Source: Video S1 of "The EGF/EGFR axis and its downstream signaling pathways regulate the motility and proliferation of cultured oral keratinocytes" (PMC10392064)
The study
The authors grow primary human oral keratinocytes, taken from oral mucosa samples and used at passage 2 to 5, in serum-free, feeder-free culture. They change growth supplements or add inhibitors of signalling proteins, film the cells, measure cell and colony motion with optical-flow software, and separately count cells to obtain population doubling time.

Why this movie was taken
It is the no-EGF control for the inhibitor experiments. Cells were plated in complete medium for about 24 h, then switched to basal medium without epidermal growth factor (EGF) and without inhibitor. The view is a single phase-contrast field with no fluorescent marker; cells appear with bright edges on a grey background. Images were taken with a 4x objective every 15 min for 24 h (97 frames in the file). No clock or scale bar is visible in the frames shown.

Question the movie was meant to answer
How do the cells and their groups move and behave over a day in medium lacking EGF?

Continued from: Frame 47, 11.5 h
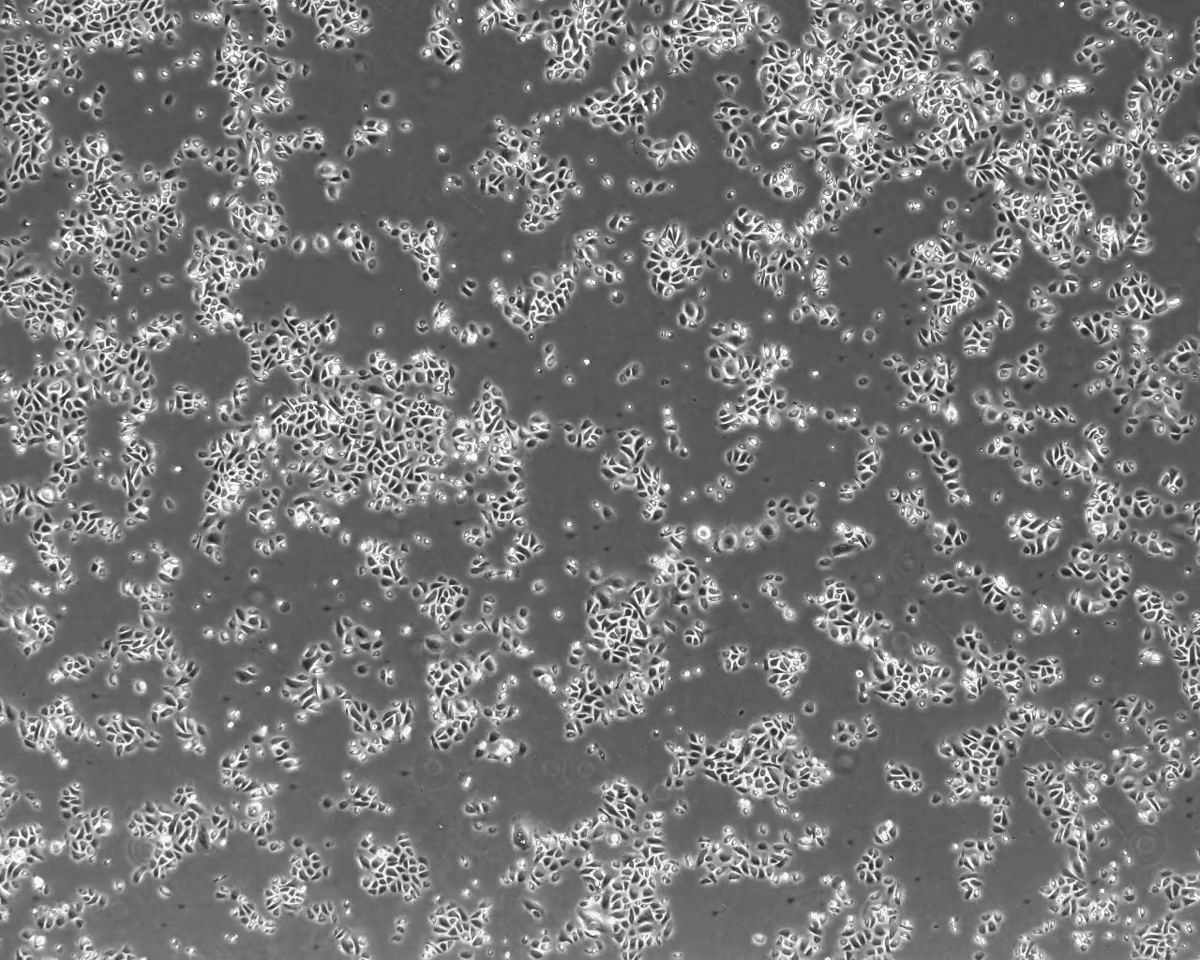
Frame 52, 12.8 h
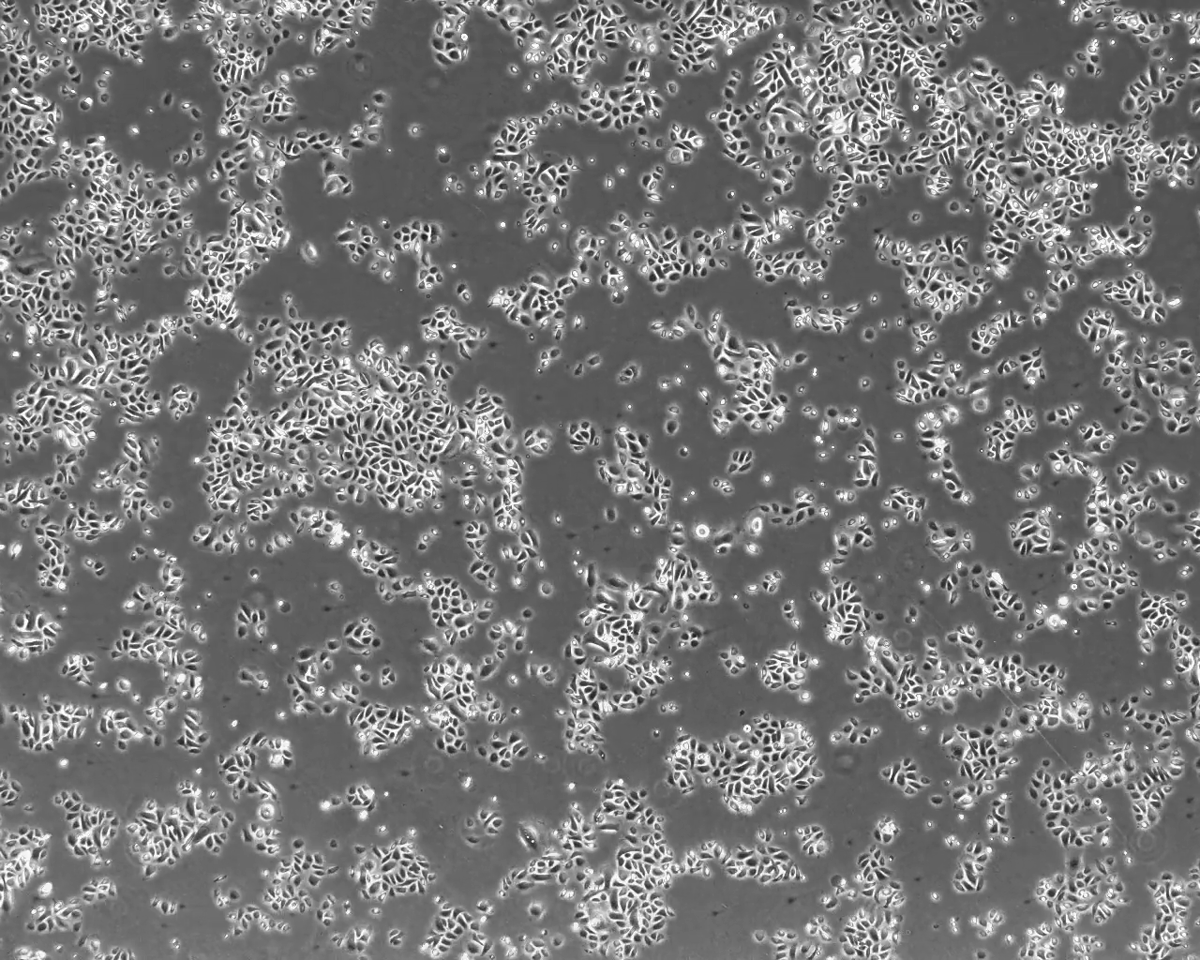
Halfway through the movie, the keratinocytes without added EGF still exchange neighbours, and the large central-left colony is consolidating what it recruited. Its left-flank group, once joined by a thin strand, is now part of a broad, rounded sheet, while cells along its right flank align into a downward-pointing chain. Probably broad contact lets cadherin junctions accumulate and share tension, with edge lamellipodia still pulling outward.

Below the crowded upper right, contact is briefer. A tapering colony reaches the island beneath it through a narrow neck by about 12.0 h, then separates by 12.5 h as its cells gather into a wedge. Contractile recoil or cells crawling back could explain this. In the lower right, a diagonal chain parts from its upper portion while its lower portion merges with the neighbouring colony into a continuous band.

Movement shows no slowdown, so the cells retain a basal motility without added EGF. They keep dividing too: above the lower-central colony, a cell that had rounded up at 11.3–11.5 h becomes two small daughters by about 11.8 h. Half a day of withdrawal has therefore not stopped mitosis.

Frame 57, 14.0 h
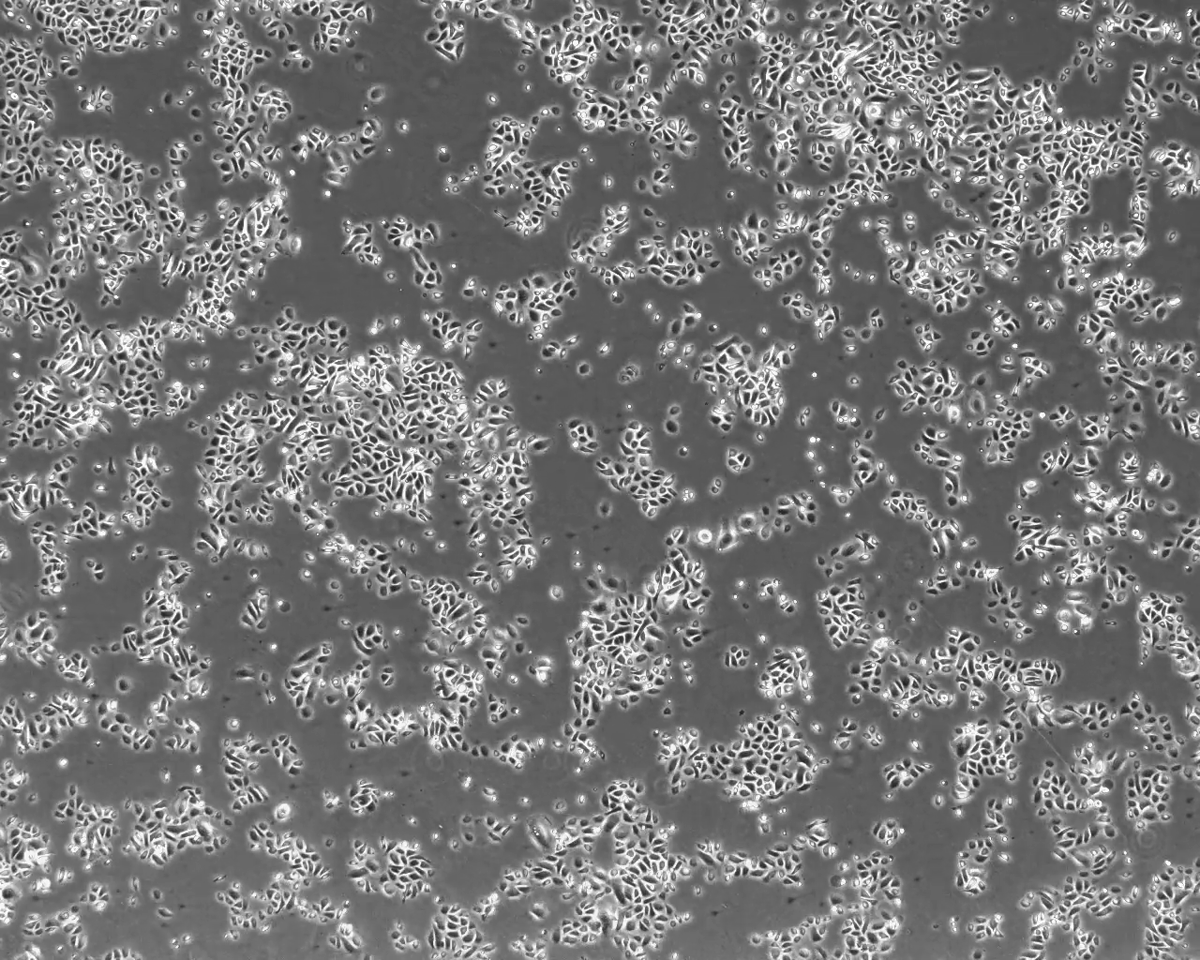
Without added EGF, the keratinocytes' broad contacts also prove reversible: the large central-left colony, which seemed to be consolidating at 12.8 h, loosens into lobes. Gaps open between its dense core and left flank, and between the core and the right-flank chain, which has widened into a band. Outward crawling at the flanks combined with contraction of the core could produce this; width alone evidently does not secure a contact.

The central island sheds its trailing upper-left cells around 13.5 h and gathers into a fan, while the short chain to its upper right breaks into smaller clusters. Below the large colony, by contrast, neighbouring groups join into a continuous arch. A thin file also extends down from the crowded upper right into open substrate.

Cohesion and traction thus remain closely balanced, probably with junctions still turning over. Movement shows no slowing at 14 h. Below the large colony, a cell at a group's edge rounds up at about 13.3–13.5 h and probably divides, since small bright cells lie in its place by 13.8 h; cell number is thus likely still rising while contacts turn over.

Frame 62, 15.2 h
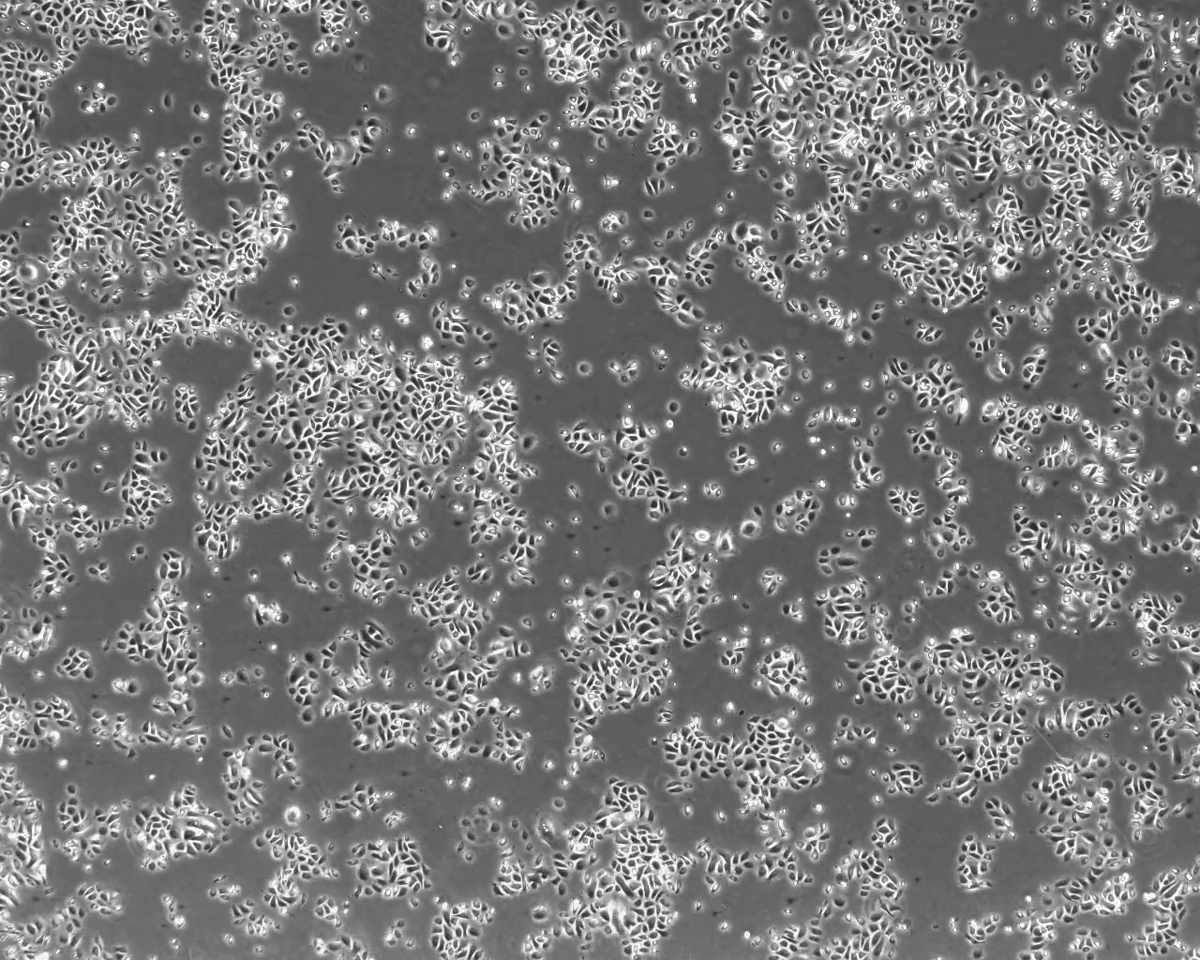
Without added EGF, the keratinocytes keep exchanging neighbours, and the large central-left colony reverses the loosening seen at 14 h. Its core and left flank close most of the gap between them, and its upper-left edge joins the neighbouring arched group by about 15 h. Lamellipodia probably crawl into these gaps and re-form cadherin contacts on meeting. Beneath the colony, the diagonal file toward the arch breaks up, leaving a compact cluster where its lower cells were.

The thin file from the crowded upper right also fails to become dispersal: by about 14.8 h its upper part has shortened and its lower cells seem to join a slanting strand from the group beside it. Next to it, a colony packs more densely and links more broadly to the cells above. The central fan rounds up by 14.5 h, then loosens again, suggesting that contraction and spreading alternate within an hour.

Motility shows no decline. Occupied substrate keeps edging up, to about 55%, while cells stay as compact as before, so division is probably still adding cells even where gathering hides individual events.

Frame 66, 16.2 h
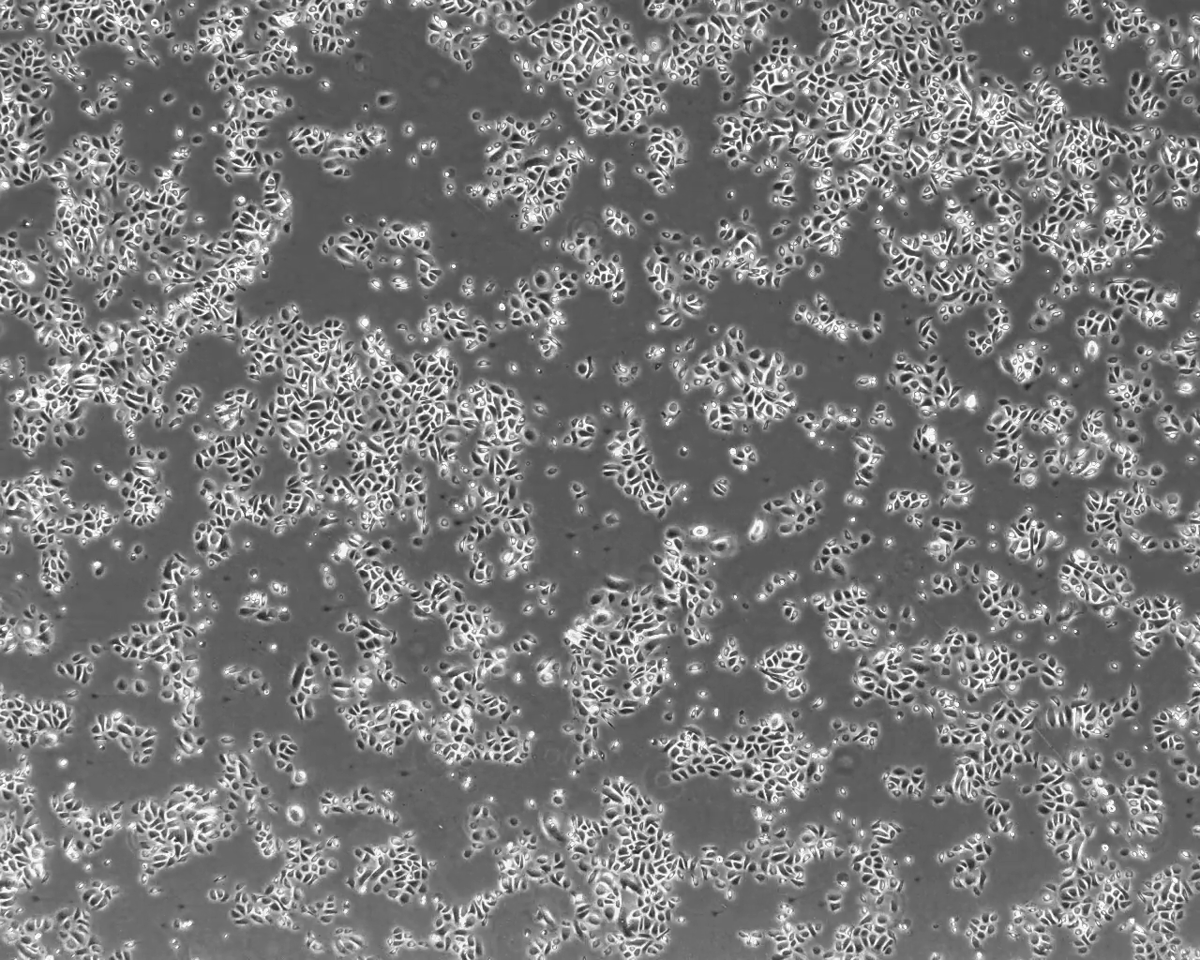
The keratinocytes without added EGF continue to swap contacts, and the colony below the crowded upper right shows that dense packing is as reversible as broad contact. Compact at 15.2 h, it loosens from 15.5 h and bends into a crescent around a cleared pocket by 15.8–16.0 h. By 16.2 h scattered cells occupy part of that pocket, while a gap has opened toward the group on its right. Probably cells on opposite sides crawl outward faster than interior junctions can hold them; tension from the sheet above could also pull the pocket open.

Just below, loose cells gather into a rounded cluster over the same hour, so cohesion has not failed generally. An arm of the upper-middle colony detaches and persists as a separate compact island, and the central fan flattens outward again, fitting its earlier cycle of gathering and spreading. These changes occur at a pace similar to before, suggesting sustained basal motility. Division continues inside groups: below the large central-left colony, a flat cell rounds up at about 15.5 h and two daughters have flattened beside each other by 16.2 h, so the group grows without recruiting anyone.

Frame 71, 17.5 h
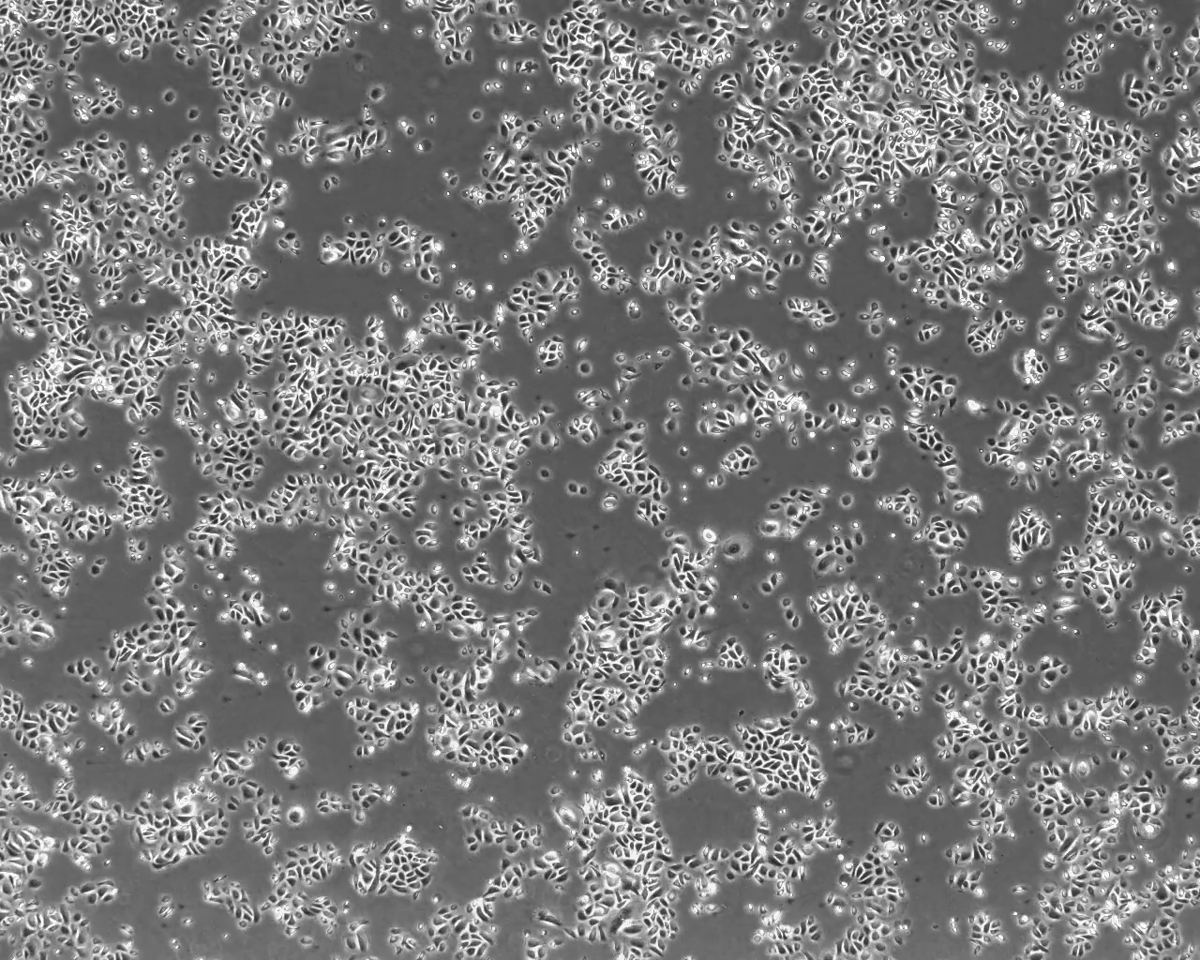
The keratinocytes without added EGF still remake contacts within an hour, so separation here is often temporary. The compact island that had detached from the upper-middle colony regains contact with it by 17.5 h, as cells from the colony extend down to meet it. In the colony below the crowded upper right, the pocket largely fills by about 16.8 h, but a new gap opens beside it by 17.0–17.2 h, leaving the colony attached mainly through its upper right side. Probably crawling cells close one defect while traction and junctional tension open another.

The central fan stretches from about 16.8 h into a diagonal band and reaches small groups on its right. Next to it, a compact cluster and the file below it link into a continuous strand by 17.0 h, which still holds at 17.5 h. Cells below the large central-left colony also join its lower edge.

Motility shows no decline. Near the lower right, a cell that rounded up at 16.0 h pinches into two at about 16.5 h and the daughters begin to flatten by 16.8 h, so division still supplies cells to these groups.

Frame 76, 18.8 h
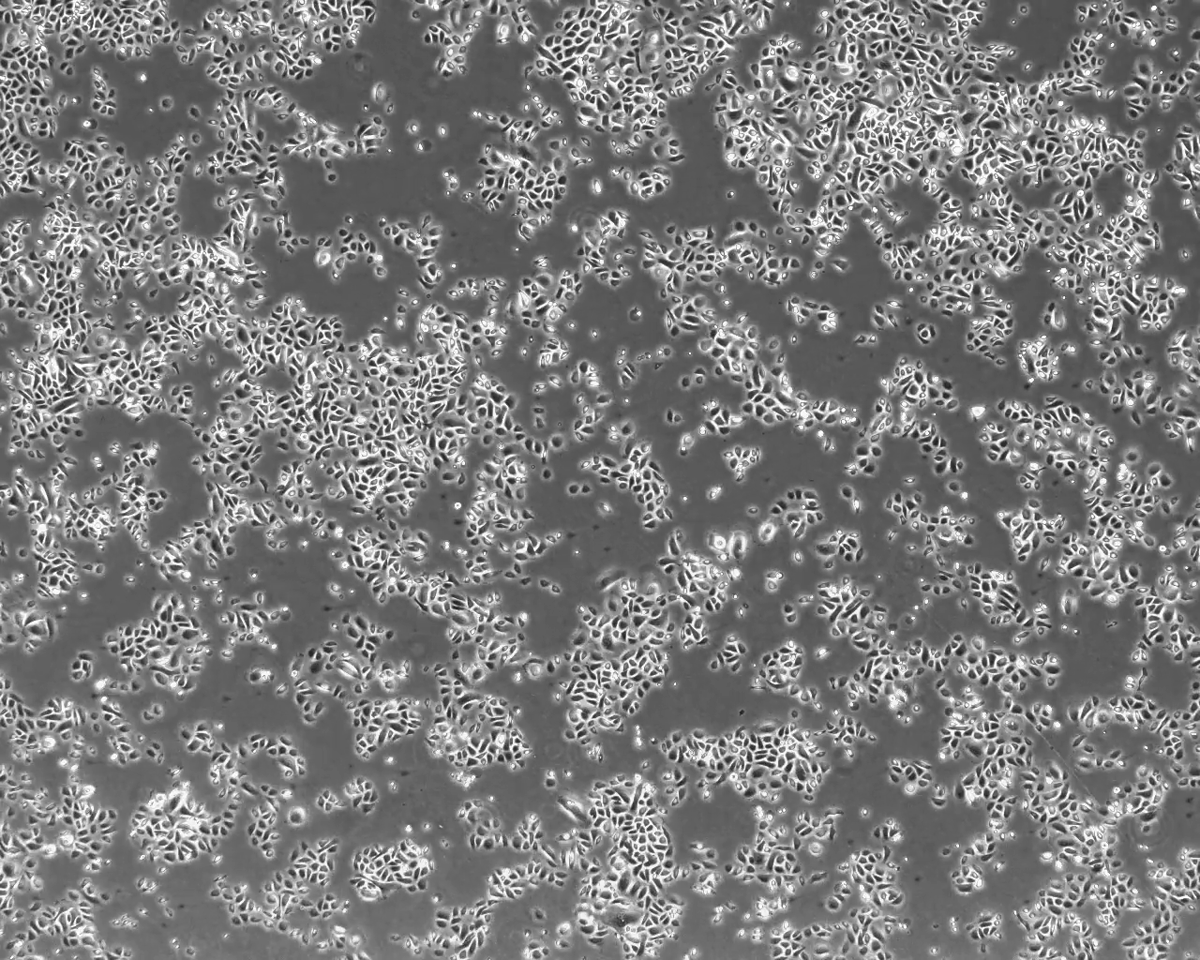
Without added EGF, the keratinocytes are still repairing broken contacts while others shorten or fail. The colony below the crowded upper right, attached at 17.5 h mainly through its upper right side, regains contact on its left: cells along that flank extend up toward the sheet by about 18.2 h, leaving a smaller, partly enclosed pocket at 18.8 h. Lamellipodia probably meet across the gap and seed new cadherin contacts.

The cluster-and-file strand near the central band pulls in the opposite way. Its lower tail loosens, while a small group on its left joins, giving a two-legged chain; the central band itself narrows. Tension along thin files, or cells simply crawling up them, could explain this. The right side of the large central-left colony loosens from its core, yet the lower-central colony joins more broadly with the group at its upper right.

Movement continues at a similar pace, without shared direction or lasting dispersal. Below the large central-left colony, a cell within a group rounds up at about 17.5–17.8 h and leaves two flattened daughters by 18.2 h. Cells now occupy about 60% of the substrate, so the population fills in while its contacts turn over.

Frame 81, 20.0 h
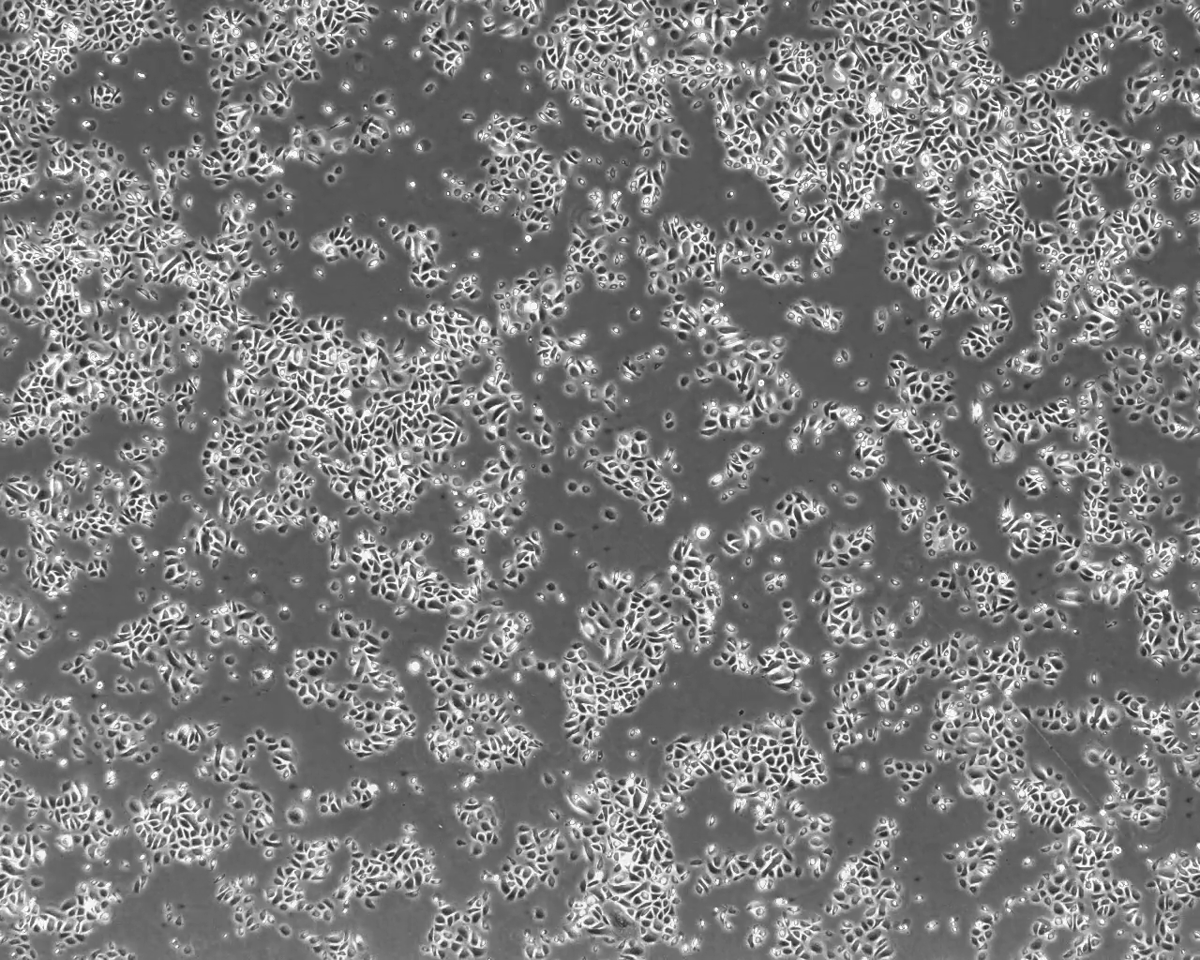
Without added EGF, the keratinocytes again undo contacts they had just repaired. The colony below the crowded upper right had regained its left-side contact with the sheet by 18.8 h, but that flank thins and gives way over the next hour, so by 19.8 h the pocket opens onto bare substrate. Contacts less than two hours old probably rely on cadherin links not yet reinforced by desmosomes. The rounded cluster below it also loosens from about 19.2 h and thins to a few cells, some perhaps absorbed by the group on its right.

Elsewhere, the central band's tail joins the two-legged chain by about 19.8 h while its link to the band weakens, an exchange of partners. A bright, dense cluster at the lower left flattens by 20.0 h into clearer polygonal cells, which favours reversible contraction or piling up over death.

Motility persists at a similar pace, and so does proliferation: in the open space at the upper left, a lone spread cell rounds up at 19.0 h, pinches at 19.5 h and crawls on as two daughters by 19.8 h. The whole sequence takes under an hour, so most mitoses show in only two or three frames and are easily missed.

